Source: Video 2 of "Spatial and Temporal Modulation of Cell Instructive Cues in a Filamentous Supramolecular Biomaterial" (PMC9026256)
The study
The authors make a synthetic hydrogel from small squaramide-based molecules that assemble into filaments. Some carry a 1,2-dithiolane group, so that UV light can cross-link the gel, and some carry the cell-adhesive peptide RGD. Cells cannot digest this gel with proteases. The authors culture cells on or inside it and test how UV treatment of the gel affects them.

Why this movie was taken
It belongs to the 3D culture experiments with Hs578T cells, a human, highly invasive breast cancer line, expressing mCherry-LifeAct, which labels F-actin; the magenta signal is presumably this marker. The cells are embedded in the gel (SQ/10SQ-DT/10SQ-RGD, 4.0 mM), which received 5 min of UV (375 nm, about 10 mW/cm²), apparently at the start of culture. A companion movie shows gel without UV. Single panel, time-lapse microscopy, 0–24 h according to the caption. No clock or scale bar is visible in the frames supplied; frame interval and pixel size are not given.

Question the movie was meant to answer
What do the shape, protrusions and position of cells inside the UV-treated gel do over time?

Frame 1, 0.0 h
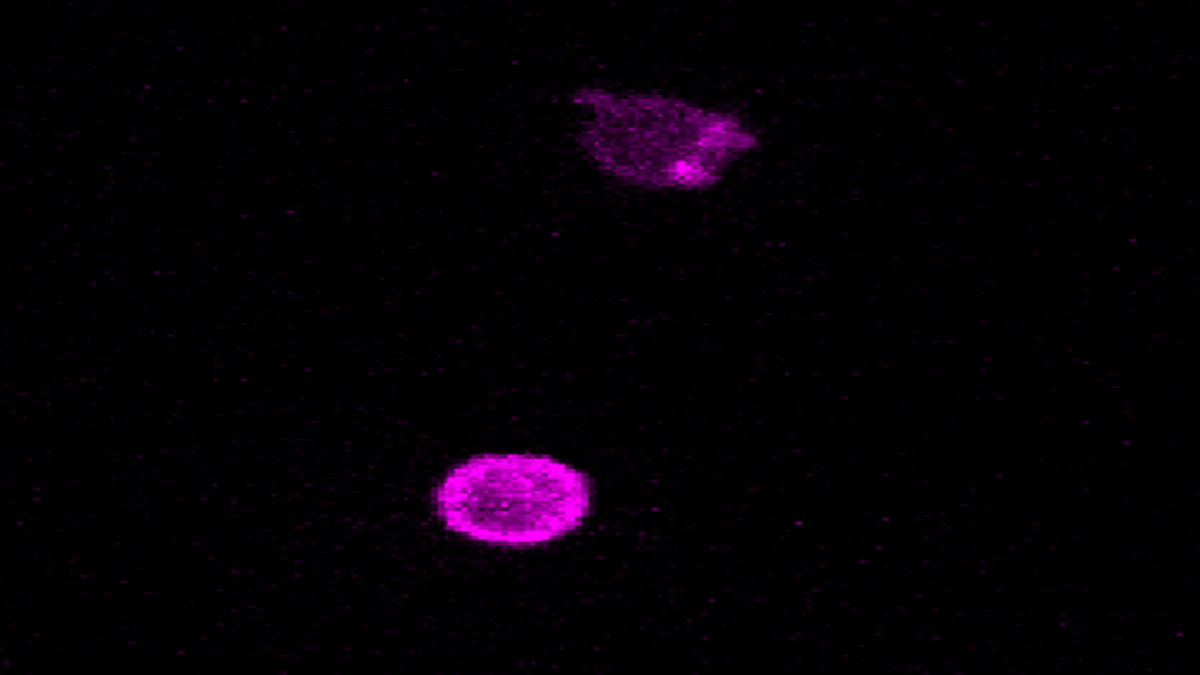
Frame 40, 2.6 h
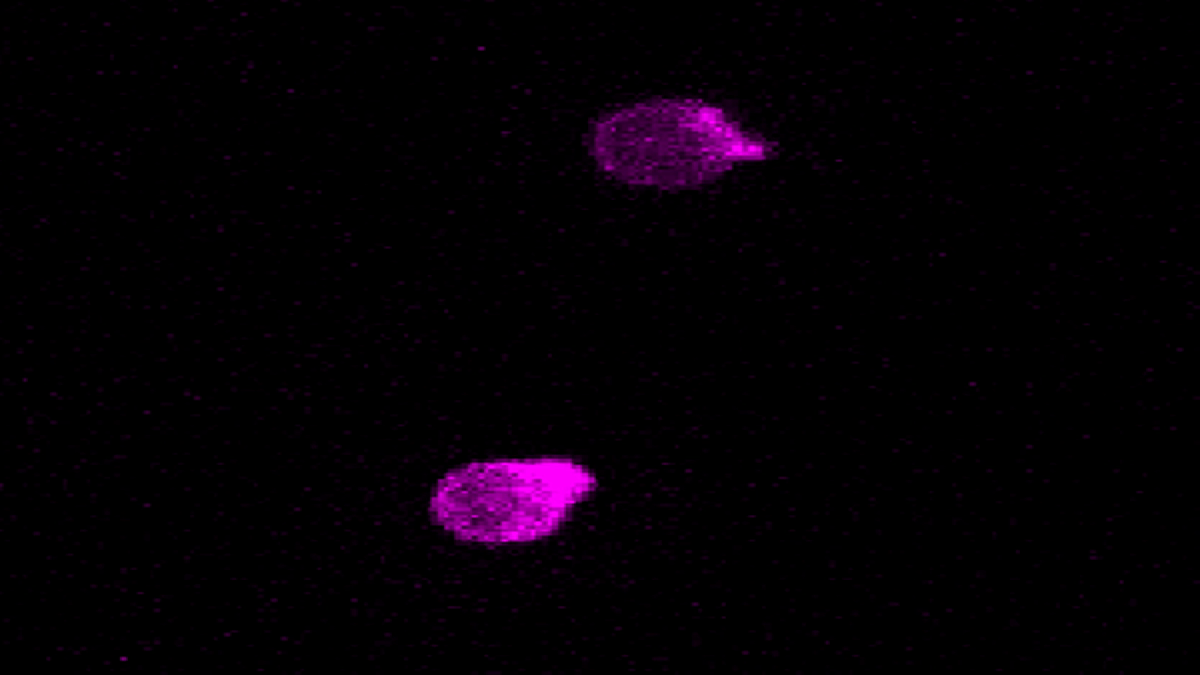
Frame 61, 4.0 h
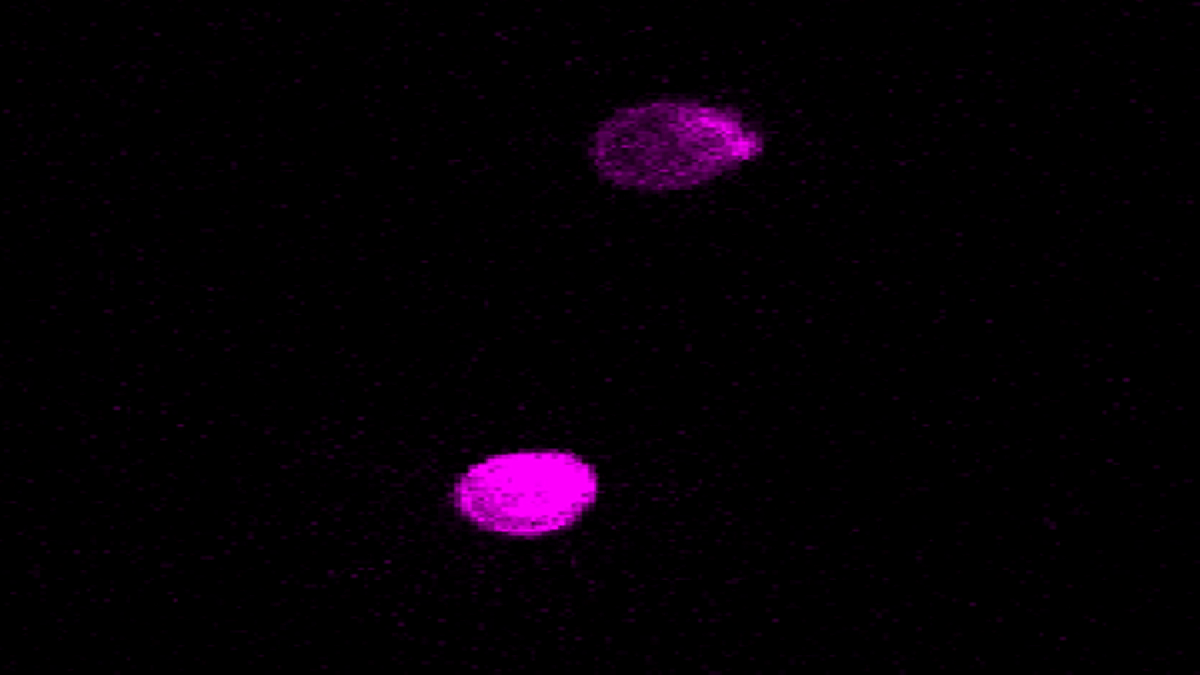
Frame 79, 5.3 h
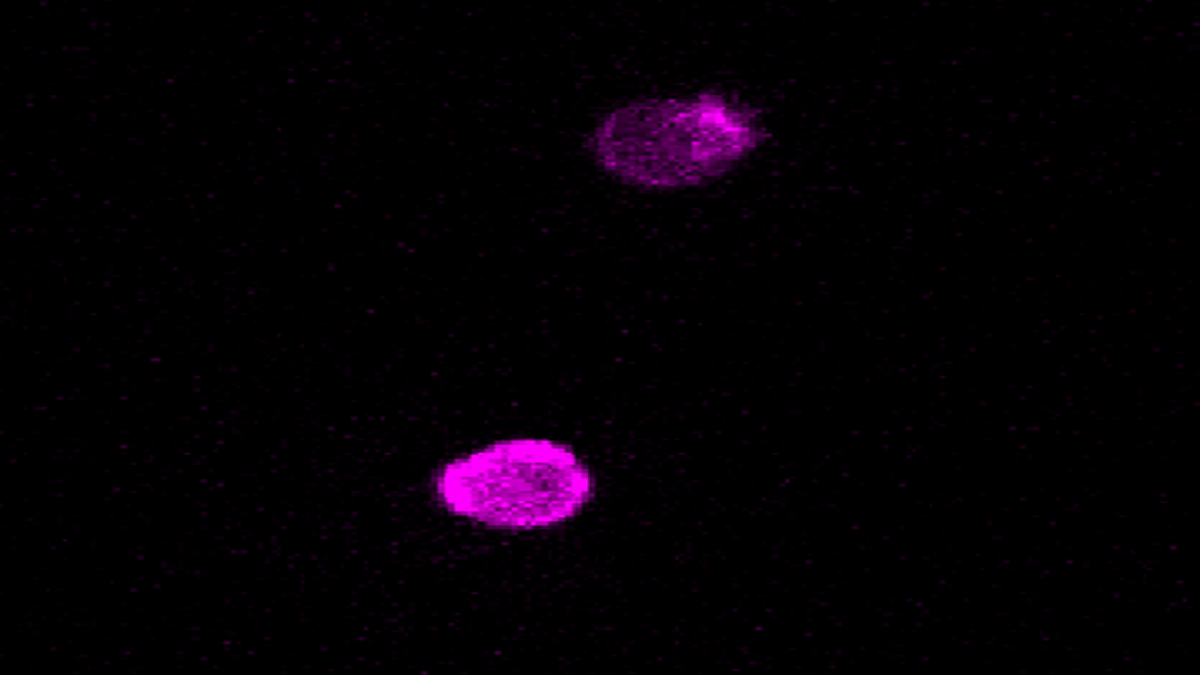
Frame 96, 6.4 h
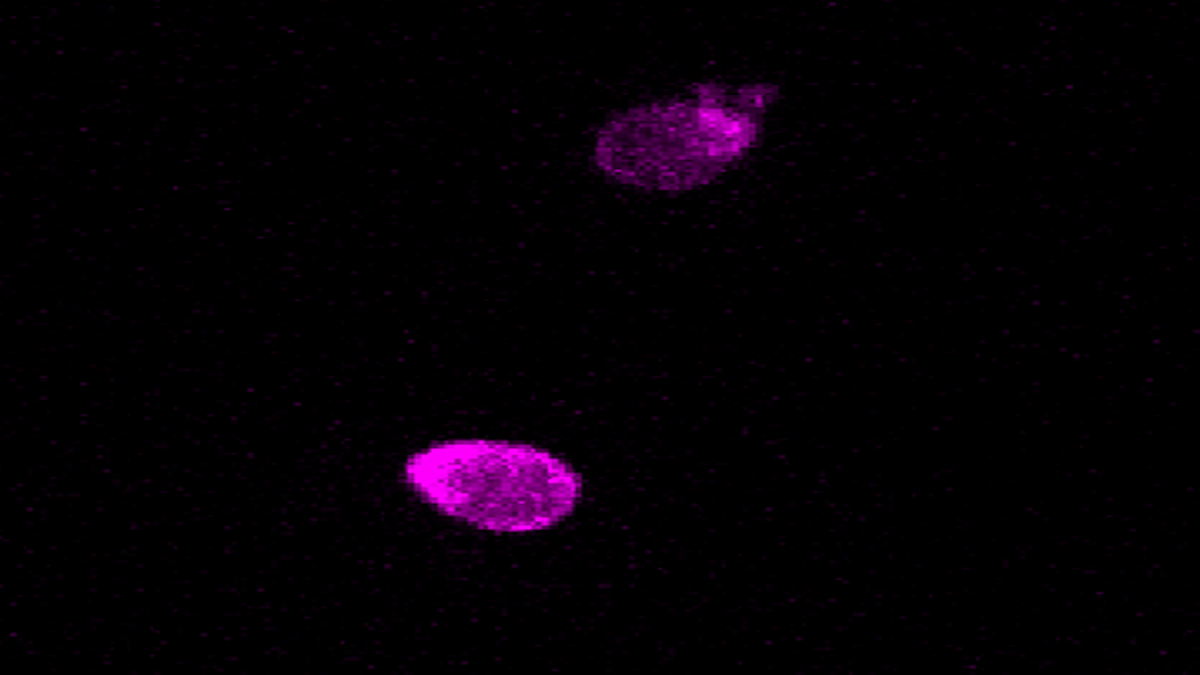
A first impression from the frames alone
The long process may reuse a site that was probed, lost and re-probed several times with growing reach. Seen: a short point (0.0-0.7 h), a spike (2.6-3.8 h), a side spike (9.5 h) and a faint point (about 14.4 h) all leave nearly the same part of this end in nearly the same direction. The long process emerges there from 14.8 h. By eye, the 9.5 h spike reaches slightly further than the earlier ones, and the process then passes them all. Probes from the shoulder (6-9.5 h) and far flank (12-13.7 h) did not develop this way. Inference: the cell may wear a channel into a gel it cannot digest, so the memory sits in the matrix rather than only in cell polarity. Alternatives are a pre-existing soft spot, or a stable internal pole that keeps choosing the same site. Established: cells can open paths mechanically in plastic, non-degradable gels; whether this cross-linked gel is plastic enough is not shown.

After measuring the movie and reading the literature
Long cell arm grows from repeatedly probed side
One cancer cell in a stiffened gel pushed out and withdrew short spikes around its actin-rich side for about 14 hours, then grew one long arm from a spot it had probed before, but longer and longer-lasting probes elsewhere led nowhere, so this film does not show that it wore a path into the gel.

What cannot be tested comes first: the gel is not imaged, so whether a probe leaves a channel is unknown here, and there is one process-forming event in one cell.

The dimmer cell sits almost still in UV-stiffened gel, probes for about 14 hours, then extends one long process. The first reader noticed that it leaves a place probed before with increasing reach, and suggested wear of the gel.

I first corrected the film. It has 120 distinct images and is stretched about 1.65-fold sideways, which makes protrusion directions look more alike than they are. I then mapped outline reach at each angle over time.

The return to one site is real. Spikes leave near the later emergence point at 0-1.3, 2.4-4.0, 4.4-5.3 and 8.8-9.8 hours, with a marginal point at 14.4 hours, before the process starts at 14.8 hours. The increase in reach is not: about 4.7, 4.6, 4.3, 6.1 and 2.7 native pixels, against noise of about 0.8; the process then grows to 22. The site was quiet for about 4.6 hours before the last, shortest probe.

Nor does the site stand out. The shoulder was probed longest (about 5 hours) and farthest (10.7 pixels), then again several times, with four times the summed reach, yet gave no process. The flank was re-probed too. Of 13 front-side episodes, 4 lay within 20 degrees of the emergence point against 2.7 expected; other choices of list, angle and window give p from 0.13 to 0.82. Simple wear would favour the shoulder. Probe axes scatter, and the images are low-resolution projections.

One measurement goes the other way. In the no-UV film, one of two cells extended its process from a heavily probed side: only 8-12% of angles had more prior probing. That fits gel memory, but equally a lasting front. The two crowded films were not measured.

My best explanation is exploratory probing around a persistent front: the bright actin focus stays on the same side. It does not point exactly at the emergence site, and polarity as the cause is inferred. Gel memory and a pre-existing soft spot remain possible; the source paper outlines deformed gel around a UV cell (Fig S28D) and reports 13% plasticity.

The idea is in print. Wisdom and colleagues saw protrusion cycles that lengthened and widened before migration in plastic, non-degradable gels, with matrix changes persisting after retraction (PMC6175826). The source paper describes whole-cell channel reuse. What is left is one example of repeated probing before extension in a less plastic gel. A useful test would image gel tracers and count repeat probes in many cells, with and without UV.

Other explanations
(1) Wear or plastic channel in the gel (about 13%). For: the site had been probed; plasticity 13 +/- 5% remains after UV; Fig S28D outlines plastically deformed gel round a UV cell; the no-UV left cell extends where it probed most. Against: no stepwise growth in reach; about 4.6 h without clear probing at the site (9.8-14.4 h), then the shortest probe; the longest, most persistent probes (shoulder) gave no process; axes scatter. Gel never imaged here: the decisive test (residual deformation after retraction) cannot be run.
(2) Pre-existing soft spot or pore (about 12%). Fits the revisits; not testable without a gel label.
(3) Projection or display effect as the whole account (about 7%). For: 10x NA 0.3, 10 um z-steps, maximum projection, so probes at different depths can look coincident; the stretch exaggerates alignment. Against: the main excursions persist at three thresholds.
(The remainder, about 3%, is unassigned.)

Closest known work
Nearest: PMC6175826 (Wisdom et al. 2018, opened in passages). LifeAct MDA-MB-231 cells in plastic, non-degradable networks show protrusion-retraction cycles before migrating; protrusions 'typically lengthened and widened', suggesting 'that these structures widen pores in stages', and matrix densification persists after retraction. Same: cycles before commitment, and the proposed mechanism. Differs: high plasticity, matrix imaged, many cells. Left as new: one cell in a low-plasticity photo-cross-linked gel that re-probes several sites before one long process, without a lengthening trend.
PMC9026256 (source, opened): channel reuse at whole-cell scale.
PMC8257581 (opened in passages): cells return to previously visited areas through long-lived footprints; on 1D/2D micropatterned surfaces, not in gel.
PMC9523704 (opened in passages): stepwise force within one protrusion, not site reuse.
PMC8786978 (not opened; search opening only): model of invadopodial protrusion into a fibre network.

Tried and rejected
Growing reach with each visit: rejected as a trend. Coincidence tighter than chance at the front: not found (p 0.13-0.82 across choices; 1 cell, low power). Threshold artefact: main excursions persist at three thresholds; the 14.4 h point stays marginal. Drift: body moves 2-3 native px, too little to create the pattern. The reach measure does find clear cases (process 22 px, shoulder 10.7 px). Bottom cell: few scattered excursions, no long process. Scripts in checks returned nothing and were rerun. My first draft gave the quiet gap as 5 h; a check puts it at about 4.6 h. Could not run: gel deformation after retraction, depth of each probe, repeat statistics over many cells.

